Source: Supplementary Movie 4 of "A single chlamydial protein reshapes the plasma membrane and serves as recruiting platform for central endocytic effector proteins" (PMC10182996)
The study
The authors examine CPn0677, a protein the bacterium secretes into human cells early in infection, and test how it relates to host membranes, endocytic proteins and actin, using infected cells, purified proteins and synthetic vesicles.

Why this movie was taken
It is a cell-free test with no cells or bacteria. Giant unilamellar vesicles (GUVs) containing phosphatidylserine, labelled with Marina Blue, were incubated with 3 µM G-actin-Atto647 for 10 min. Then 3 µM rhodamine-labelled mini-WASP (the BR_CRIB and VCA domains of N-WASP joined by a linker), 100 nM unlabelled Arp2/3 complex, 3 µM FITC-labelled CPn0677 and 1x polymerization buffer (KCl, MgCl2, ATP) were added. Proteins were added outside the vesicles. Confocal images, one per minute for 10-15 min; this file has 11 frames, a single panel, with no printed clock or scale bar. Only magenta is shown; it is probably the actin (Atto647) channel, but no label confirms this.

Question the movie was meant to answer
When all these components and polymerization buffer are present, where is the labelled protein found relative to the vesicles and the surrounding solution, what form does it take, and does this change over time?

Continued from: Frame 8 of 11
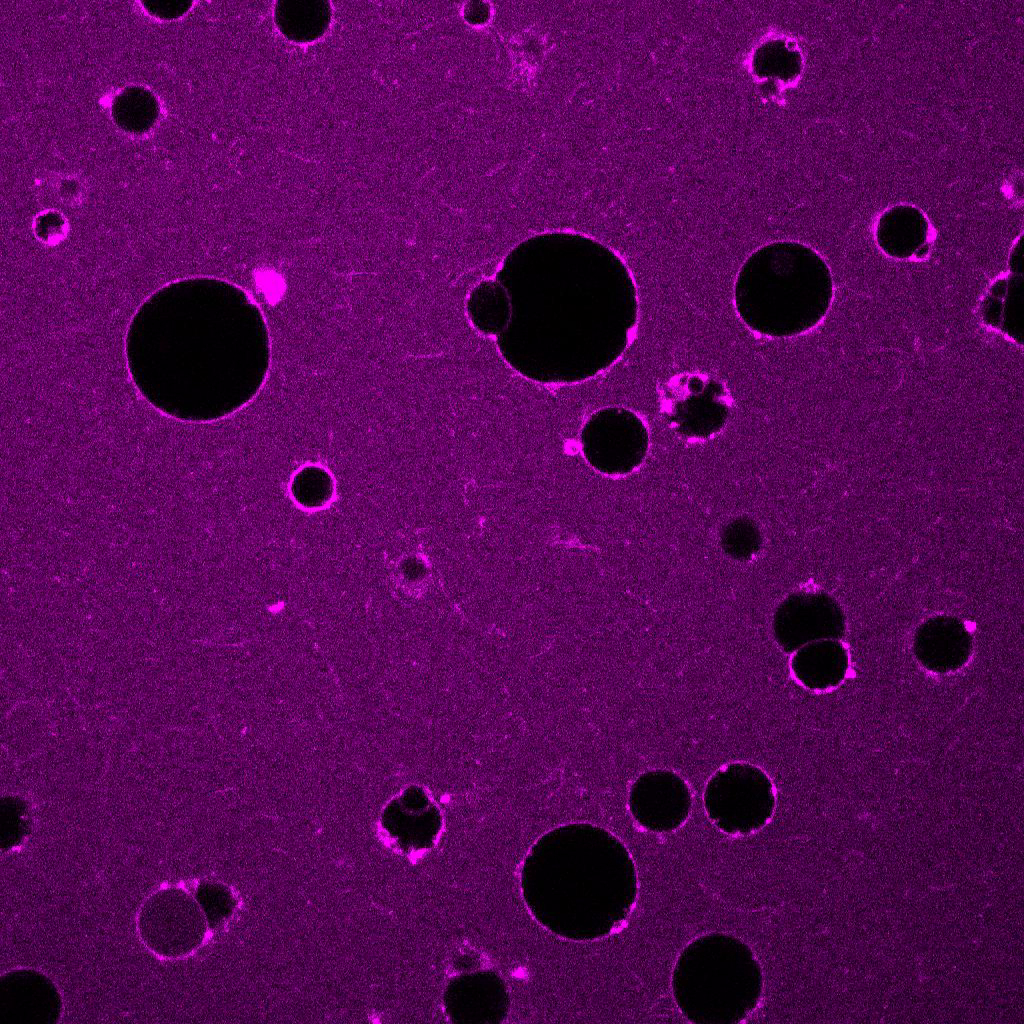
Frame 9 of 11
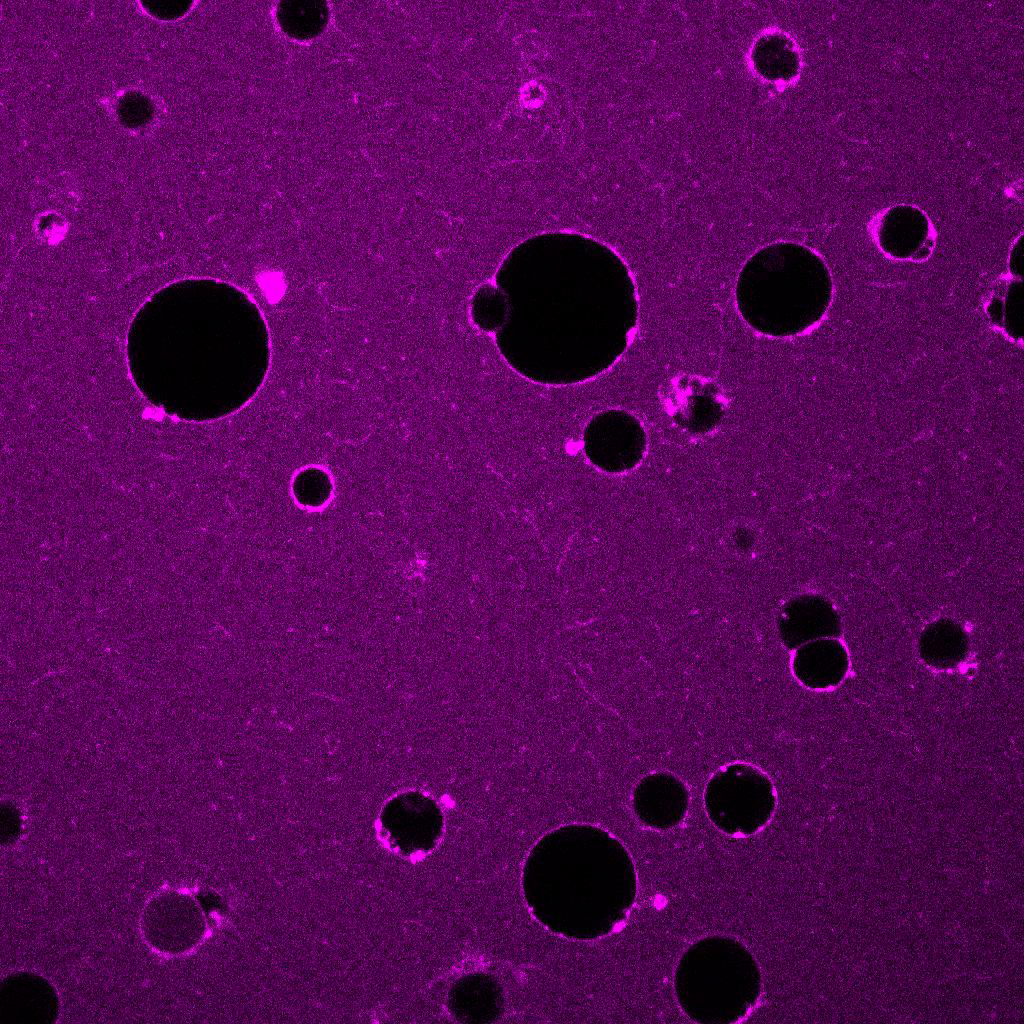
Actin filaments, if that is the label, are again plentiful between the vesicles, but this still does not show a burst of assembly. Fibres become more visible just as many small vesicles lose lumen width, as two notes ago, and they thinned out when the lumens widened. That repeated pairing suggests filaments are unevenly distributed with height. The diffuse pool shows no clear loss.

The small central vesicle is once more a knot of fibres without a lumen, supporting a mesh over its pole. A tiny coated vesicle near the top now appears as a ring with long fibres spreading around it, so small membranes can anchor or nucleate asters. The small vesicle with the thick, complete rim goes the other way: its fuzzy halo is weaker again, leaving a crisp ring.

The cluster beside the medium-sized vesicle keeps tiny lumens in its dense material, favouring glued vesicles over a simple coat. Two new clumps sit on membranes. One is on the large vesicle opposite its dense neighbouring mass, near where a free clump passed two minutes earlier; the other is on the rim of a smaller vesicle that already carries a bright spot. Either may have docked or drifted into view. Large vesicles remain round and sealed, with thin, patchy rims.

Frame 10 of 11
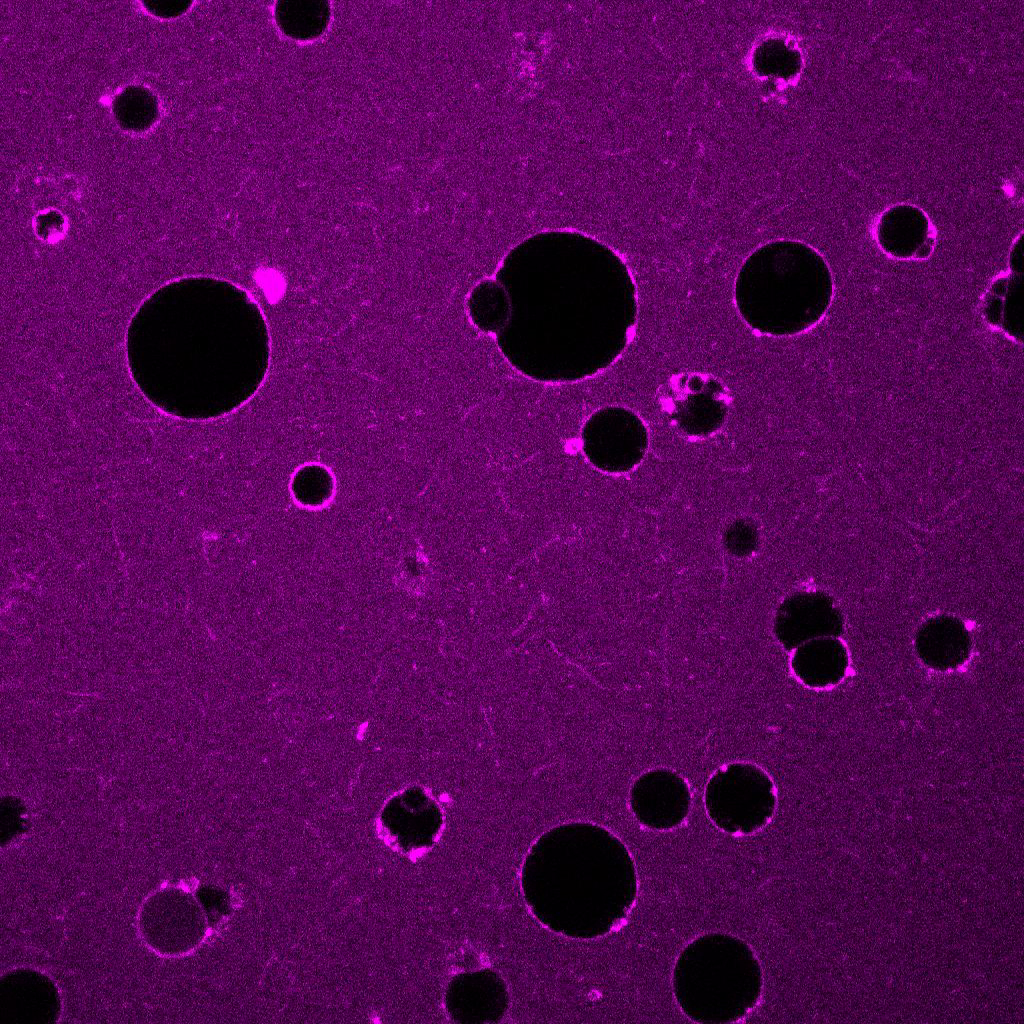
Actin filaments, if that is the label, remain plentiful in solution even though many small vesicles now show wider, darker lumens, as expected nearer their equators. This breaks the pairing I described last note, so section height alone cannot explain the fibres. Some net elongation is plausible, and several fibres, including a bent one near the joined pair, look long, but drift still limits that inference and the diffuse pool shows no clear loss.

The membrane coats show little net growth. The largest vesicle keeps its side patch; where its small partner joins it, the shared boundary is much fainter than the outward-facing rims, consistent with protein reaching membrane mainly from outside. The glued cluster shows its tiny lumens more sharply, and the medium-sized vesicle's clump is faintly hollow again, supporting small coated vesicles within both.

The clump newly seen last time opposite the dense mass is gone, so stable docking is not supported there. The clump on the smaller vesicle's rim is still in place, less bulky but at the same spot although the section has shifted, so that one has probably docked. The tiny ring near the top is now a loose mesh, probably a section past its lumen rather than disassembly.

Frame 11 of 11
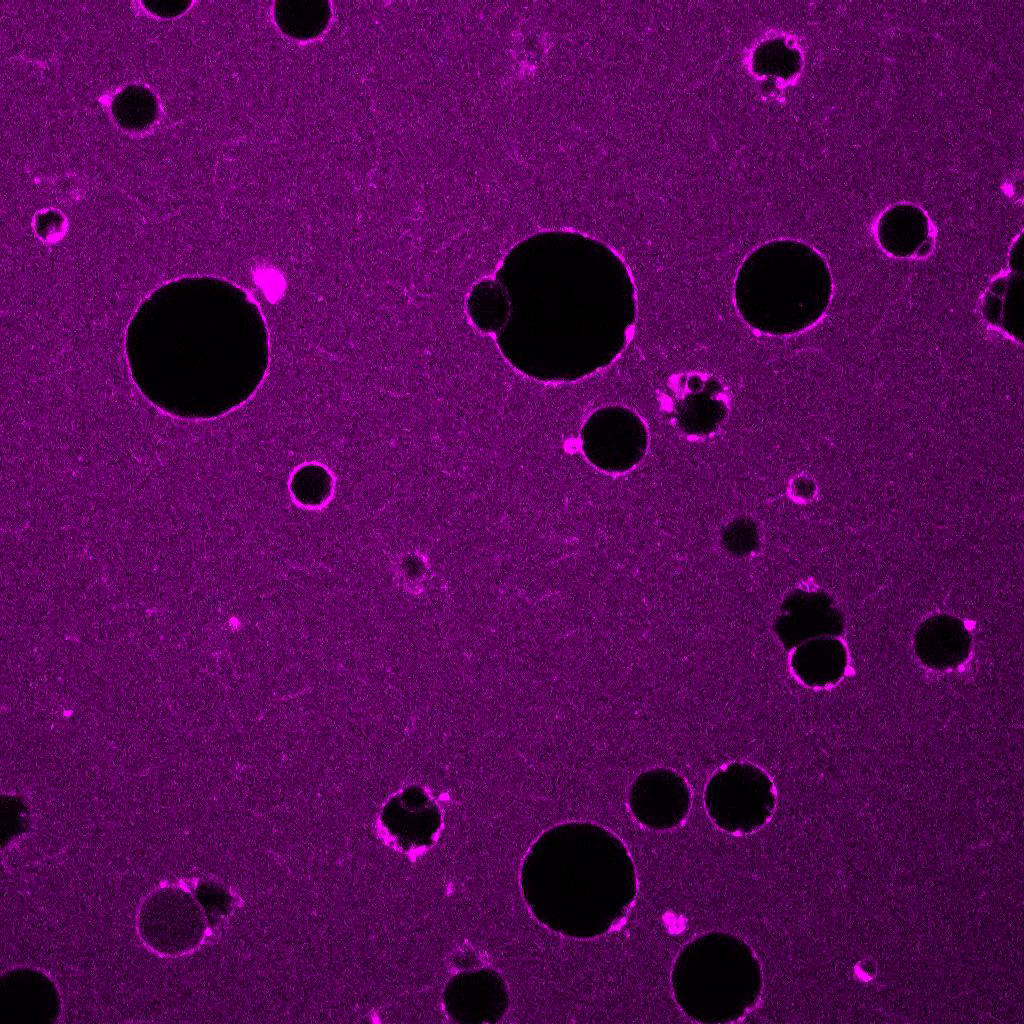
Free actin filaments, if that is the label, are much sparser in this last interval, while the membrane-bound rims and patches hold steady. The long fibres near the joined pair are gone, yet most vesicles keep the same positions and lumen widths. A height shift therefore explains this poorly, and the net elongation I called plausible last time is not supported. Free fibres probably drifted out of the plane, though smoother texture in this frame could also hide thin ones. Wholesale disassembly is unlikely within a minute, and the diffuse pool looks unchanged.

The largest vesicle keeps its side patch, and the glued cluster keeps its tiny lumens. Two small vesicles have entered the plane already coated, one with a short fibre at its rim and the other thickly covered on one side. Overall, protein concentrates in rims and patches on outer membrane surfaces within the first frame and largely stays there, but the fuzzy fringe outside many coats has steadily thinned. Around the small thick-rimmed vesicle it has lost about three quarters of its excess signal, leaving a crisp ring of unchanged size. The filled compartment of the joined pair has dimmed to about 60% of the solution, which suggests a closed, unreplenished pool. Large vesicles are not visibly deformed. This single channel cannot assign recruitment to CPn0677.

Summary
Phosphatidylserine vesicles offer membrane on which CPn0677 and mini-WASP might concentrate actin assembly. In other work, VCA domains activate Arp2/3 to start branches, and ATP-actin then elongates. If the label is actin, assembly had begun by the first frame (0 min; delay after mixing unknown): patchy coats marked most vesicles, and fibres and aggregates lay in a diffuse pool. From 1 to 9 min, free fibres rose and fell without a reliable trend, and they were sparse at 10 min. Focus changes, drift and uneven image texture explain much of this, but not all. The diffuse pool showed no clear loss.

Coat rims and patches persisted, but their outer fringe did not. The excess signal just outside the rim fell steadily, by about 70% at the largest vesicle and 75% at a small thick-rimmed one, with lumen size and rim brightness nearly constant. Filaments may have been shed, shortened or compacted onto the membrane. N-WASP VCA itself speeds loss of Arp2/3 branches in other work (PMC10152144), one possible cause. A small central vesicle showed radiating fibres at 5 min and only a knot at 8 min, suggesting a mesh over its pole. Most lumens stayed dark, so most membranes stayed sealed. Large vesicles stayed round, but several smaller lumens were scalloped.

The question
Partly answered. The labelled protein, probably actin, is enriched on the outer surfaces of most vesicles as rims, bright patches and dense clumps, with short fibres extending from some (frames 1, 4 and 6). It also remains diffuse in solution and forms free fibres and aggregates (frames 1, 6 and 9), so assembly is not restricted to membranes. It is largely excluded from sealed lumens. The rims and patches are present in frame 1 and retained in frame 11, with no clear progressive growth; the change over time is loss of the fuzzy fringe, which leaves smoother, crisper rims.

The movie misses the onset and contains no omission control. In the paper's companion movies, actin with CPn0677 alone gives membrane patches but no fibres (Supplementary Movie 2), and actin with mini-WASP and Arp2/3 but no CPn0677 gives smooth rims and only a few short fibres late (Supplementary Movie 3). Neither lists polymerization buffer, so the fibres here cannot be credited to CPn0677. In Movie 2, Atto647-actin is the only dye left for this channel once lipid and CPn0677 are assigned as in Movie 1, which supports reading it as actin here, although rhodamine-mini-WASP is not excluded.

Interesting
1. Neighbouring vesicles differ in coating. One small vesicle keeps a complete bright rim throughout, even as its halo thins, and in a sealed pair the lower member is brighter than the upper. Lipid content, CPn0677 density or section height could explain this. The difference is clear, its cause uncertain. Z-stacks with Marina Blue and FITC-CPn0677, across phosphatidylserine doses, would test it.

2. Several smaller vesicles have scalloped lumens, including the heavily coated one (frames 4 and 11) and the upper member of the sealed pair (frame 11). Actin networks might indent slack membranes, or adhering small vesicles might create the outline. Vesicles also become angular with CPn0677 and no actin (Supplementary Movie 1) and without CPn0677 (Supplementary Movie 3), so slack or osmotic shrinkage may be enough. I have low confidence in actin force. Membrane imaging in 3D, with osmolarity matched and with latrunculin or without Arp2/3, would help.

3. One compartment of a joined pair contains diffuse protein but no obvious internal fibres. Its signal falls from about 85% to about 60% of the steady solution over 10 min, at nearly constant size. Free exchange would hold it level, so it probably leaked earlier and resealed, and the trapped pool bleached or bound to the membrane. I have moderate confidence in the closed pool, low in why it dims or lacks fibres. Photobleaching and a size-matched soluble dye, with the other proteins imaged, would test entry and exchange.

